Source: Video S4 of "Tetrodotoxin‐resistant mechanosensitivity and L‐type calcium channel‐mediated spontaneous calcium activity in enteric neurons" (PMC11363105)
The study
The authors image calcium in the enteric nervous system of embryonic, newborn and adult mouse gut, kept alive in a dish, and test how channel-acting drugs and mechanical stimulation affect it.

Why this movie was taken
It belongs to a series of drug tests on spontaneous activity at embryonic day 18.5. Ht-PA::Cre drives the calcium sensor GCaMP6f (green, brighter when intracellular calcium rises) in neural crest derivatives: enteric neurons, glia and progenitors. In about 20% of embryos smooth muscle can also express it. The caption says duodenum; the opening title card says duodenum and jejunum. A nylon thread in the lumen presses the gut against the dish bottom to limit bulk movement. Spinning disk confocal, x10 objective, 2 frames per second, about 36.5 °C. The movie covers periods before and after adding 2-APB (20 µM in the text), an inhibitor of IP3 receptors and store-operated calcium channels. Printed clock, apparently min:s; scale bar 100 µm.

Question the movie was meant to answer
Does spontaneous calcium activity in the enteric nervous system differ before and after 2-APB, and if so, how?

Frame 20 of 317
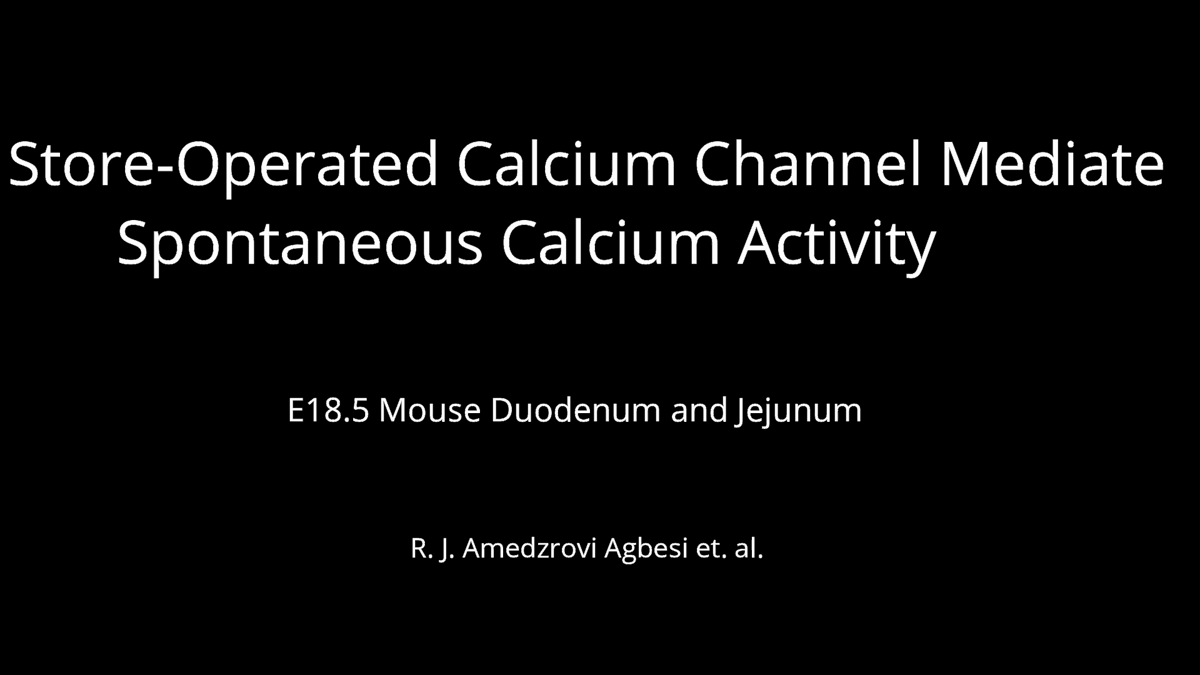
The enteric nervous system at E18.5, a day or so before birth, is a network of crest-derived neurons, glia and remaining progenitors, gathered into ganglia linked by nerve strands within the gut wall. Its myenteric layer lies between the circular and longitudinal muscle, which contracts rhythmically by itself, while neural control of movement is only just emerging at this age in the mouse small intestine (PMC10170115). From other work, a cell can raise its calcium by two broad routes: voltage-gated channels open during action potentials, giving quick transients, or IP3 receptors release calcium from the endoplasmic reticulum. When that store empties, STIM proteins sense the loss and open Orai channels in the plasma membrane, which refill it. GCaMP6f reports the summed result, not the source. 2-APB blocks the IP3 receptors and store-operated entry together, so fading activity would implicate store-based signalling without separating the two. It also affects some TRP channels and gap junctions, and quieter muscle could reduce mechanical drive to the neurons.

No tissue is visible yet: this is a title card naming E18.5 duodenum and jejunum, so the network's resting activity is still unknown. The card's statement that store-operated channels mediate the activity is the authors' conclusion, which the recordings before and after the drug must support.

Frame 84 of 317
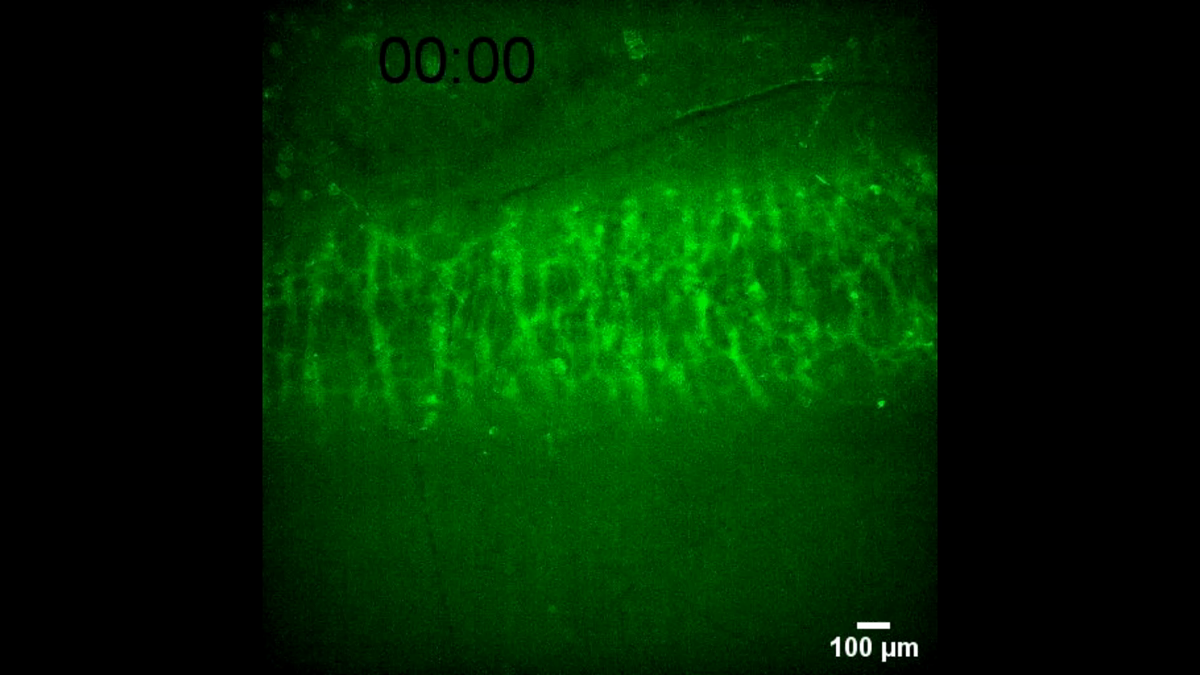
The network now comes into view at clock zero, presumably before 2-APB, since no drug label appears. The crest-derived cells have gathered into elongated myenteric ganglia and nerve strands, many running around the gut's circumference, with finer cross-links enclosing cell-poor gaps. In mouse gut, this stripe-like order is known to emerge late in gestation, with ganglia lying parallel to the circular muscle. It gives signals routes both around and along the gut.

GCaMP6f is brighter in some ganglia and scattered cell-sized spots, but one time point cannot show whether these cells are firing; brightness also reflects sensor level, cell density and focus on the curved wall. Neurons, glia and progenitors cannot be told apart here. Because signal follows the meshwork rather than an even sheet, most of it probably comes from crest-derived cells, although weak smooth muscle expression remains possible. Spontaneous activity must therefore be judged from rises and falls within the same ganglia.

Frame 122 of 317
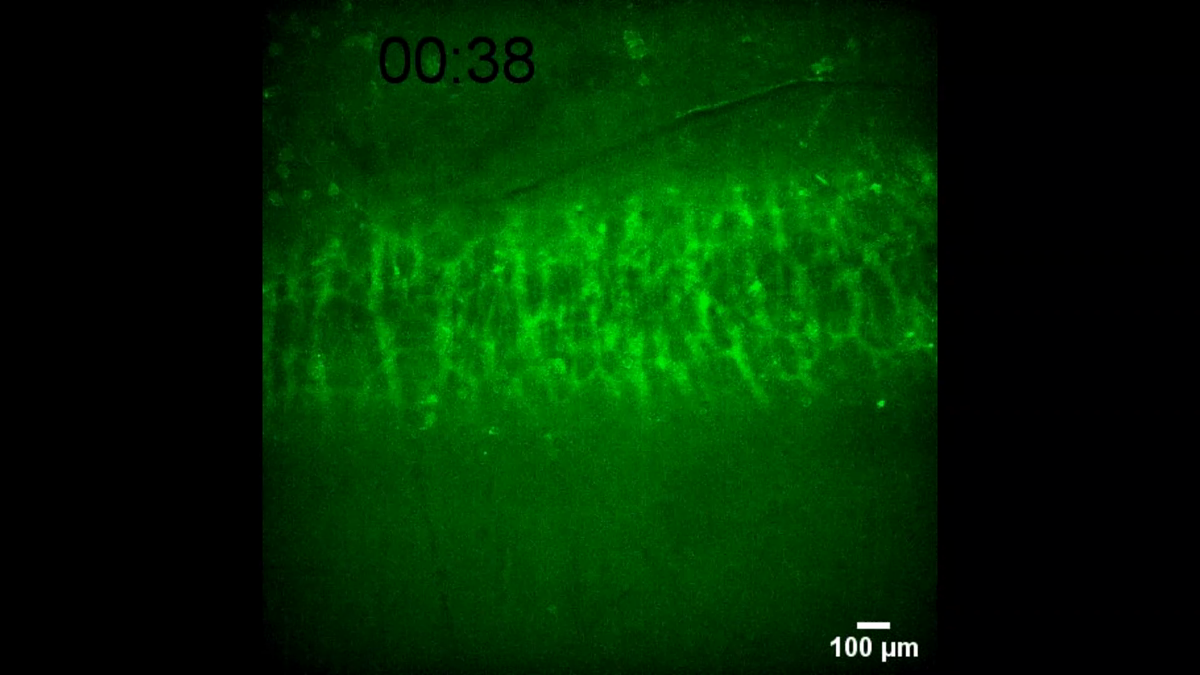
Individual crest-derived cells raise calcium one after another while most of the network stays near rest, so activity is scattered rather than swept through the plexus. About ten cell-sized rises occur in these 38 s. A cell beside a circumferential strand brightens at about 0:07 and stays bright for some 12 s; another, about 80 µm away, joins it at 0:14. Others light singly elsewhere, including near the far end of the visible gut, and from about 0:33 cells in two neighbouring areas some 300 µm apart switch on. Each rises within a second or two, then fades over roughly 3–12 s while the surrounding strands change little.

These are calcium transients in individual cells or small clusters. Their duration exceeds what one action potential usually gives with GCaMP6f, suggesting bursts of spikes, store release or both. A whole-muscle wave would brighten the wall more evenly, so smooth muscle is an unlikely source for most of them. The wall also slides slowly lengthwise, by perhaps 10–20 µm at one end and hardly at all at the other, a gradual change that could not switch one cell on and off within seconds. With no drug label yet, this sparse but steady firing is the likely baseline.

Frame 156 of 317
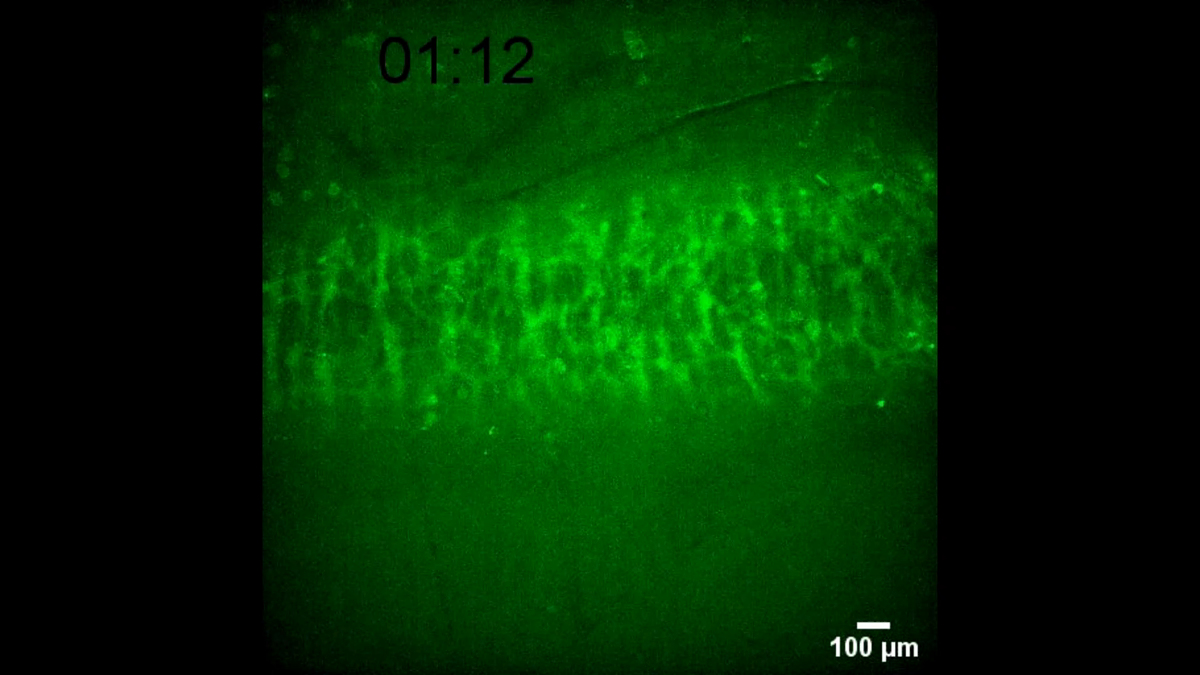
Small groups of crest-derived cells raise calcium at different times while most of the plexus stays near rest, so the baseline remains sporadic rather than network-wide. About 125 µm from the cell already active at 0:38, a branched patch switches on at about 0:41, stays bright for some 10 s and is back near rest by 0:55. It lies beside a strand, partly in a cell-poor gap, and several smaller spots around it light between 0:39 and 0:53. Single cells far along the gut also fire, at about 0:41, 0:49, 0:53 and 0:57. At about 1:02 a separate cluster in a ganglion toward the gut's edge lights up, and it has faded by 1:12.

The patch's signal is much longer than a single spike usually produces with GCaMP6f. Repeated firing or IP3-driven release, perhaps in glia, could explain it. The string of neighbouring onsets suggests slow local spread, of the order of 10–20 µm per second, but independent firing, or parts of one branched cell, would look similar. The distant cells share no obvious timing with it. The wall keeps sliding slowly lengthwise, again by 10–20 µm at one end, and this steady deformation does not visibly recruit the whole plexus.

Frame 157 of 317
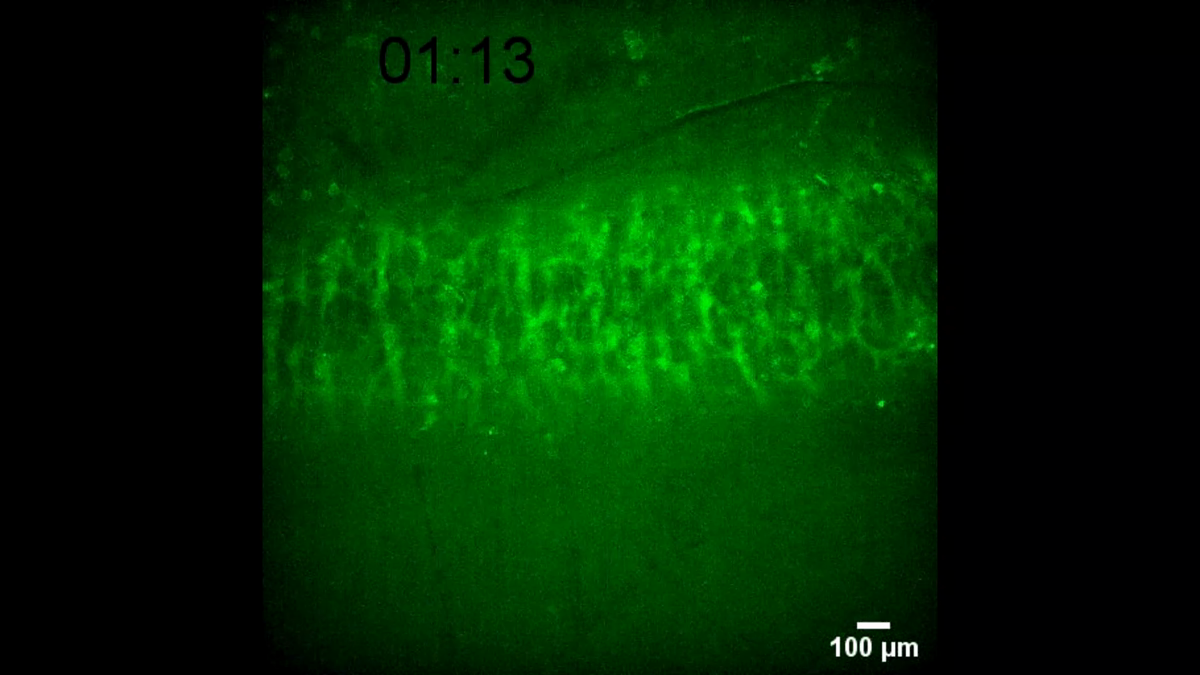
The plexus stays near resting calcium over this second, and no ganglion or cell group clearly starts a new transient. Signal falls slightly and evenly, by about 5%, across the whole field, including the empty bath beside the gut. A change shared by tissue and bath comes from the illumination or detection, so it says nothing about the cells' calcium.

The strands around the large cell-poor gaps keep their positions, so neither a contraction nor a fast calcium signal running through the strands can be claimed here. The slow lengthwise sliding of the wall is too small to see in one second. With no drug label yet, this remains probable baseline between transients.

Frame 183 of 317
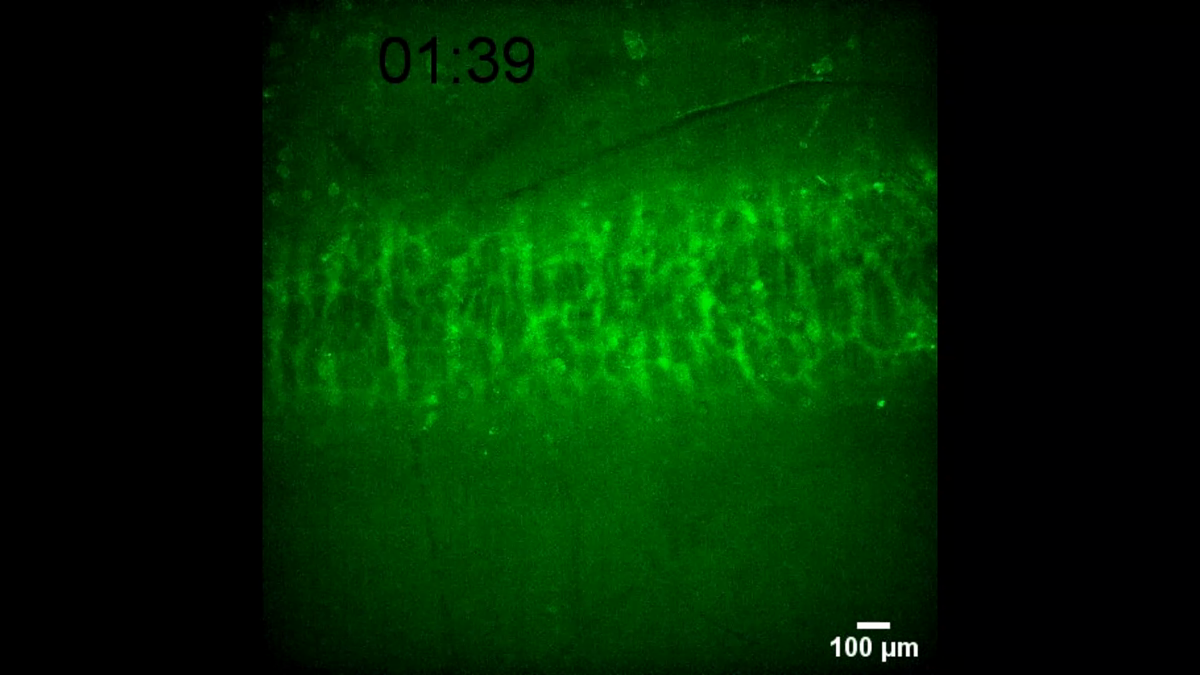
Single crest-derived cells again fire while most of the plexus stays at rest, with five clear rises over these 26 s. Four come close together: two cells light at about 1:17 and two more at about 1:19, at places up to more than a millimetre apart along the gut, and all have faded by about 1:26. One of those four lies where a cell already fired at about 0:35, so the same site repeats after some 44 s. A fifth cell, near the last but at the gut's edge, switches on at about 1:30 and stays bright for 7 s.

The rises are fast and the decays take seconds, as before, so repeated spiking or store release remains likely. The near-coincidence of four cells may be chance: the tissue between them does not light up, but unseen nerve signals could link them. The repeat shows that an active cell can recover and fire again within a minute, as expected when stores are refilled or excitability resets.

The wall continues to slide slowly lengthwise, by about 10 µm at one end, without visibly recruiting the network. With no drug label, this is still probably baseline: sparse for any one cell, but with fresh events every few seconds somewhere in view.

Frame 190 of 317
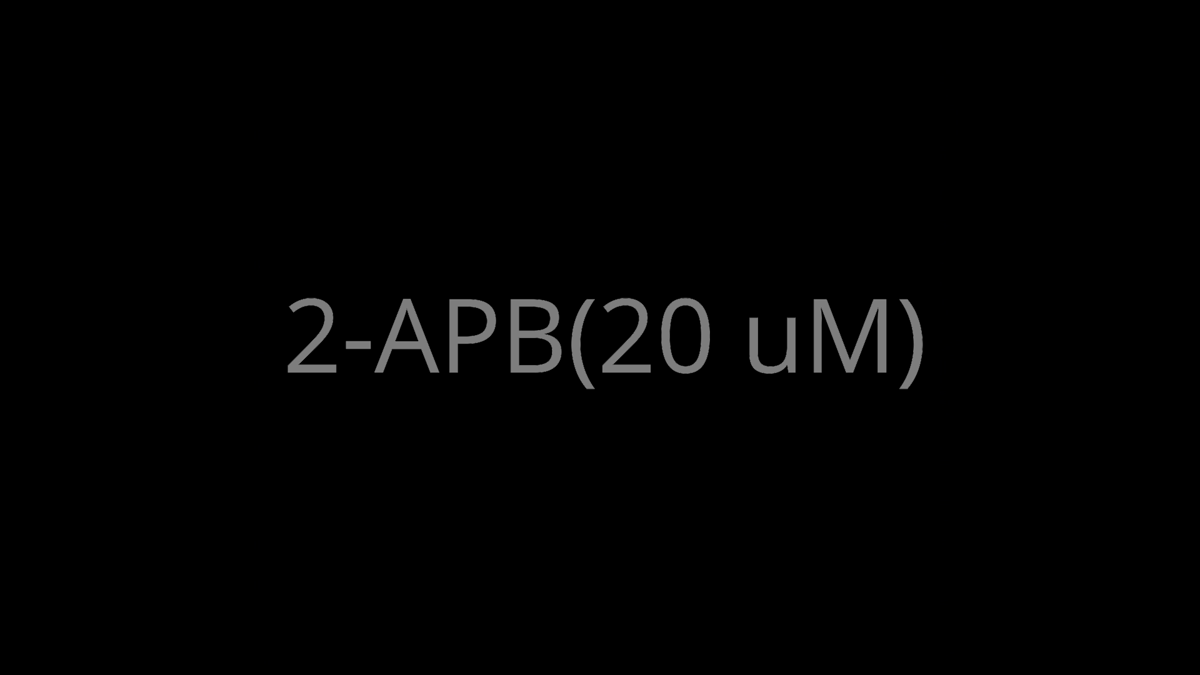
The plexus is out of view while the experiment moves to its drug condition: this card announces 2-APB at 20 µM, so the sparse local transients and wall movements up to 1:39 can now be taken as baseline. How long the gut was exposed before recording resumes is not given.

2-APB crosses cell membranes, so it should reach cells throughout the thin wall. In other cells, a few micromolar can enhance store-operated entry, while tens of micromolar inhibit it, and IP3 receptors often need similar or higher doses. At 20 µM, Orai entry is therefore probably reduced, but IP3 receptor block may be incomplete.

If stores sustain the activity, signals lasting several seconds, like the branched patch at 0:44, should become rarer or shorter, while brief spike-driven transients might persist. If the wall also stops moving, reduced muscle activity would be a competing explanation for quieter ganglia.

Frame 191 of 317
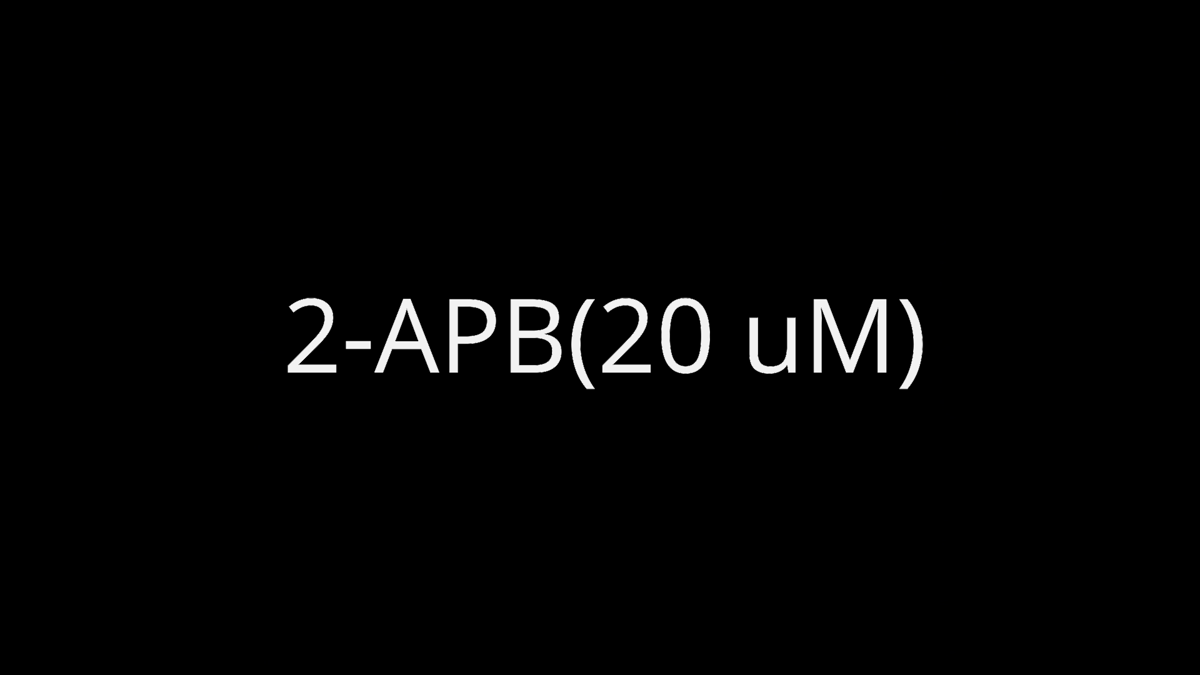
The plexus is still out of view behind the 2-APB card, so this interval shows nothing about how its cells respond to the drug, and the sparse local transients seen up to 1:39 remain the only activity to compare against.

When the tissue returns, resting calcium will be worth checking as well as transients. In other cells, 2-APB can also slow the SERCA pumps that refill the endoplasmic reticulum, usually at higher doses than this, which would tend to raise resting calcium. Reduced store-operated entry would more likely leave it unchanged or slightly lower. A modest shift in GCaMP6f brightness could still come from focus or bleaching, so the same ganglia must be compared where possible.

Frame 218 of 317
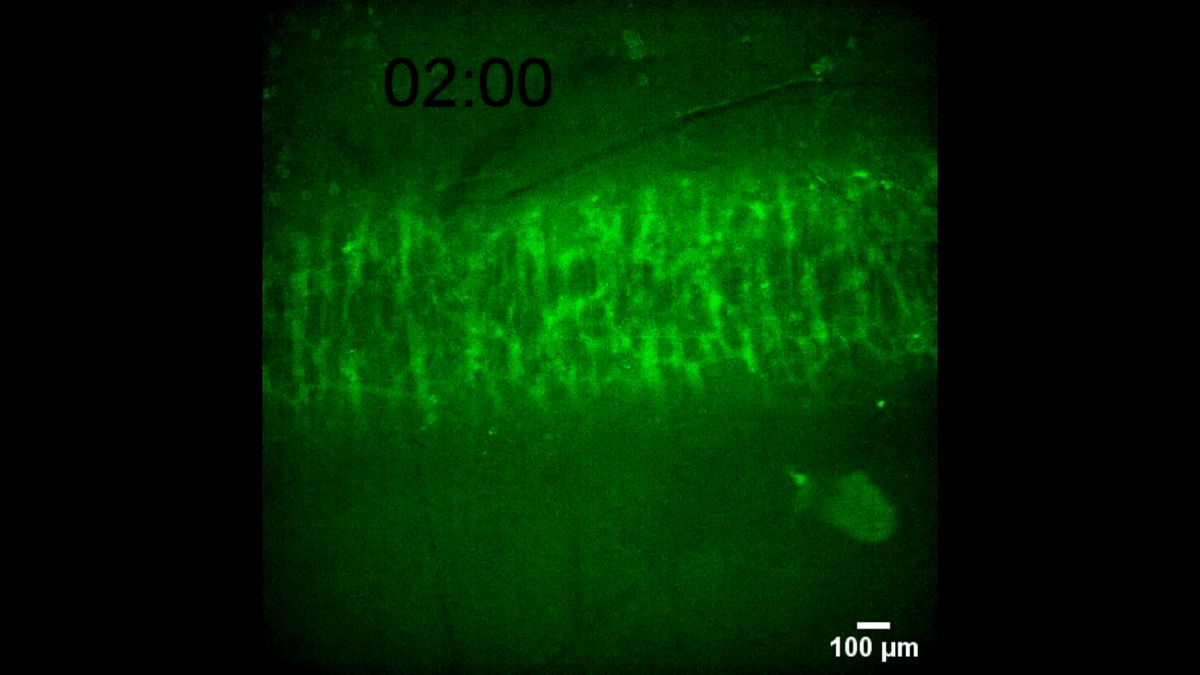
The plexus is back, now in 2-APB, with its ganglia, circumferential strands and cell-poor gaps still forming a recognisable meshwork, so the drug has not grossly disrupted the tissue. GCaMP6f remains concentrated in the ganglia midway along the visible gut. No cell group stands out as strongly as the branched patch at 0:44, although a few small bright points lie near the gut's edge toward one end. Those could be active cells or just cells with more sensor. One time point cannot separate the two, or tell silence from the gaps already common at baseline.

The persistent signal shows that the sensor is still detectable, but resting calcium cannot be judged without matched focus. The clock reads 2:00, only 21 s after the last baseline view. If it ran continuously, exposure has been very brief; more likely, separate recordings were joined, leaving the incubation time unknown. The test is now whether these same ganglia produce transients and whether the wall still moves.

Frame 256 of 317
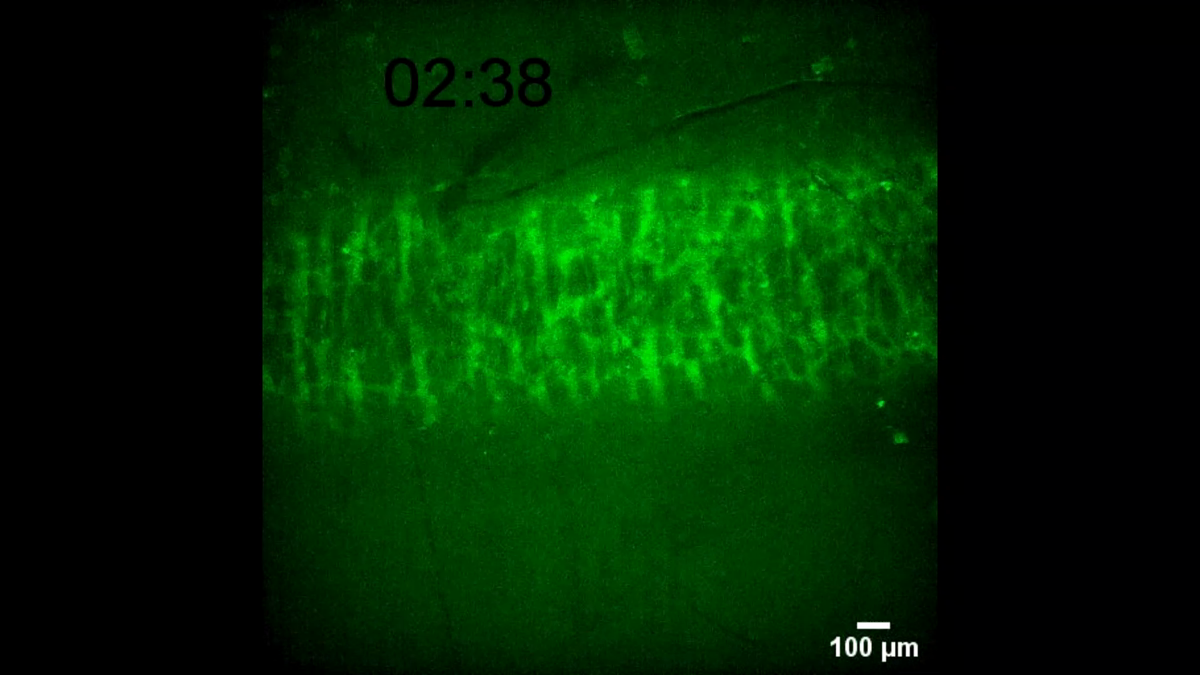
In 2-APB the plexus is much quieter but not silent: over 38 s one spot clearly fires, where a comparable stretch of baseline held about ten events. One of the small bright points near the gut's edge, toward one end, dims from 2:00 to about 2:05, then brightens sharply at 2:11–2:13 and falls back. The other points keep their place and mostly follow the wall, so they are more likely cells with high sensor or resting calcium. Ganglia midway along the gut keep similar GCaMP6f brightness, giving no sign of a large rise in resting calcium or a lost sensor.

The loss fits reduced IP3-driven release or store-operated entry, and a surviving event fits an incomplete block; in a cancer cell line 20 µM only partly blocked store-operated entry (PMC7460636).

The muscle has not gone still. The slow lengthwise sliding of baseline has stopped, but the ganglion tips along the gut's edges now move or pass in and out of focus in a wave that travels along the gut, first around 2:10–2:25 and beginning again near 2:35. This is probably a contraction of the muscle. Some movement of the wall therefore persists without exciting many cells, which weakens loss of mechanical drive as the explanation.

